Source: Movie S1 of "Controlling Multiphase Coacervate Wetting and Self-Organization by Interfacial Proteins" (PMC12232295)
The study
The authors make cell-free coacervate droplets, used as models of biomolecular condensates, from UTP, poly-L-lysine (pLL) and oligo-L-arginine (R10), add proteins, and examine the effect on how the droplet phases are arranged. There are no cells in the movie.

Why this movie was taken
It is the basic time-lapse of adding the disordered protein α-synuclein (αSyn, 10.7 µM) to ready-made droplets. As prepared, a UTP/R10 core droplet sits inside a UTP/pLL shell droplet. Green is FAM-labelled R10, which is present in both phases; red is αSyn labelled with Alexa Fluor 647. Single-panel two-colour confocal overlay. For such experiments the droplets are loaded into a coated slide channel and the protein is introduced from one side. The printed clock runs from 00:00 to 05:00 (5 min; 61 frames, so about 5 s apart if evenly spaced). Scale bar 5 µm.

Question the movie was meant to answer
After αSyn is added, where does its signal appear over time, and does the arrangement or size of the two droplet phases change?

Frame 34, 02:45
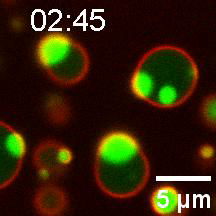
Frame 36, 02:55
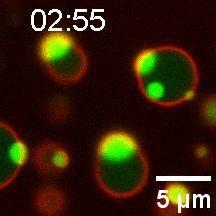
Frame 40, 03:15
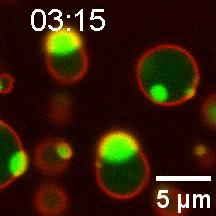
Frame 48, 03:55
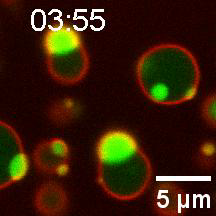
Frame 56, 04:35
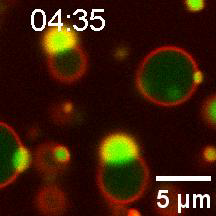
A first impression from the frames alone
One droplet holds both arrangements: an exposed core and a nested core share the same shell. Seen: from 02:30 one R10-rich core bulges through the coated surface under an αSyn cap. A second core sits against the inner side of the same rim, sharp, round and uncapped, until about 04:15, and is still uncapped when fainter at 05:00. Both share one shell, one surrounding solution and one αSyn ring, so droplet-to-droplet differences in composition or αSyn supply cannot explain the contrast. Inference: αSyn has made exposure favourable, but a nested core must first break a thin shell film, and its own surface gets no αSyn while wrapped. Nesting would then be a trapped state, and the final arrangement would depend on history as well as on tensions. The notes record the persistence; the new point is that the neighbouring core is a built-in control.

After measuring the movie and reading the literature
One droplet shows exposed and wrapped cores together
In one droplet of one movie, after the protein α-synuclein is added, one core breaks out through the surface while a second stays wrapped against the same surface for at least 95 seconds; why it stays wrapped is untested.

The tests that would settle the cause, z-stacks and timing of many cores from rim contact to cap, cannot be run on these files. The strong form of the idea, that the final arrangement depends on history, has come out negative: the authors changed the order of αSyn addition and still obtained partial wetting and chains.

What is seen is one case. In 1 droplet, for 20 consecutive frames (33-52, 95 seconds), a round core sits with its edge 0.03-0.16 µm inside the αSyn ring and no cap above it (0.76-1.11 of the ring median). In frames 31-36 another core in the same shell protrudes up to 0.5 µm under a cap up to 1.7 times the ring, and a smaller capped core stays on the rim to the end. Of five sizeable cores followed in the movie, four become capped; this one does not while in focus.

The first reader needs two corrections. After 04:15 the wrapped core leaves focus, so its state at 05:00 is unknown. And the exposed core absorbed an already capped core from an arriving droplet at 01:30-01:35. The shared shell removes differences of bath and supply, but the two cores have different histories.

I also tested my own evidence. The wrapped core holds little αSyn (about bath level), but so did the central core just after it was capped, 0.90 at frame 23, rising to 3.04 by frame 35. Low αSyn therefore means only that a core has not been exposed for long. Movie S2, with 0 of 147-308 αSyn-poor cores per frame, agrees with wrapping being temporary, but would miss a wrapped core that had loaded slowly.

A variable waiting time before breakout fits best, at about even odds: one core lay flush and uncapped for some 20 seconds, the central one capped within 15 seconds of approaching the rim, and this one had not after 95. Three cores are too few for a distribution. Slow uptake of αSyn by wrapped cores remains open, and the film is below resolution.

The paper pictures this droplet at 135 s in Figs 1d and S1 without comment, and shows similar mixtures in Figs S5b, S5e and S7, where they last to 2650 s at a lower dose. Variable induction times and path-dependent dewetting are already described for lipid double emulsions. What remains new is a single example with both states in one coacervate shell.

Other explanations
1. Uptake lag, about 25%: αSyn reaches wrapped cores slowly, so the wrapped core's own tensions have not changed and nesting is still its local equilibrium. For: its red stays near bath level; the paper links wetting to αSyn at the core-shell interface. Against: a core already capped also reads low for about 15 s (frames 23-26), so low red does not prevent exposure. Not separable here.
2. Exposure inherited by fusion as the whole cause, about 15%: a capped droplet merged at 01:35. Against: caps of 1.90 and 1.38 in frames 17-18 before the merger, and central and top-left cores break out without visible fusion.
3. Projection or focus, about 10%: contact at another height, or exposed after frame 53. Against for frames 33-52: sharp, round, edge-on at the rim. Untested after frame 53.
4. Imaging artefact: rejected for the contrast (20 consecutive frames), but saturation and compression do limit the gap and internal-red values.

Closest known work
PMC13102286 (passages opened) is nearest for mechanism: lipid double emulsions whose dewetting is 'metastable and path-dependent', with induction times varying between droplets because of kinetic barriers. Left as new here: two cores inside one coacervate shell, n = 1, without proof of the barrier.
PMC12232295 (source, opened): same system; the mixed droplet is pictured; end states described as equilibrium.
PMC6189964 (passages opened): dewetting model giving equilibrium position and time from tensions; passages read treat one inner droplet.
PMC12716314 (passages opened): fatty-acid/pH dewetting of multiphase coacervates over about 20 min; no mixed state in one shell in the passages read.
PMC7870978 (search opening only): composition sets multiphase morphology.

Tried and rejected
Ring fit on the top-left droplet failed (negative gaps before breakout) and was not used. A first S2 detector mostly flagged cores buried in chains. Red/bath as proof of wrapping was rejected because a core already capped also reads low. Edge red relative to bath is unreliable in early frames. Wrapped-core red as proof of αSyn entry was rejected because of blur and colour bleed. A simple size cutoff was rejected because a smaller rim core is exposed. Searches 20-22, 30, 31 and 36 turned up no paper on mixed core states in one coacervate shell (titles and abstracts only).

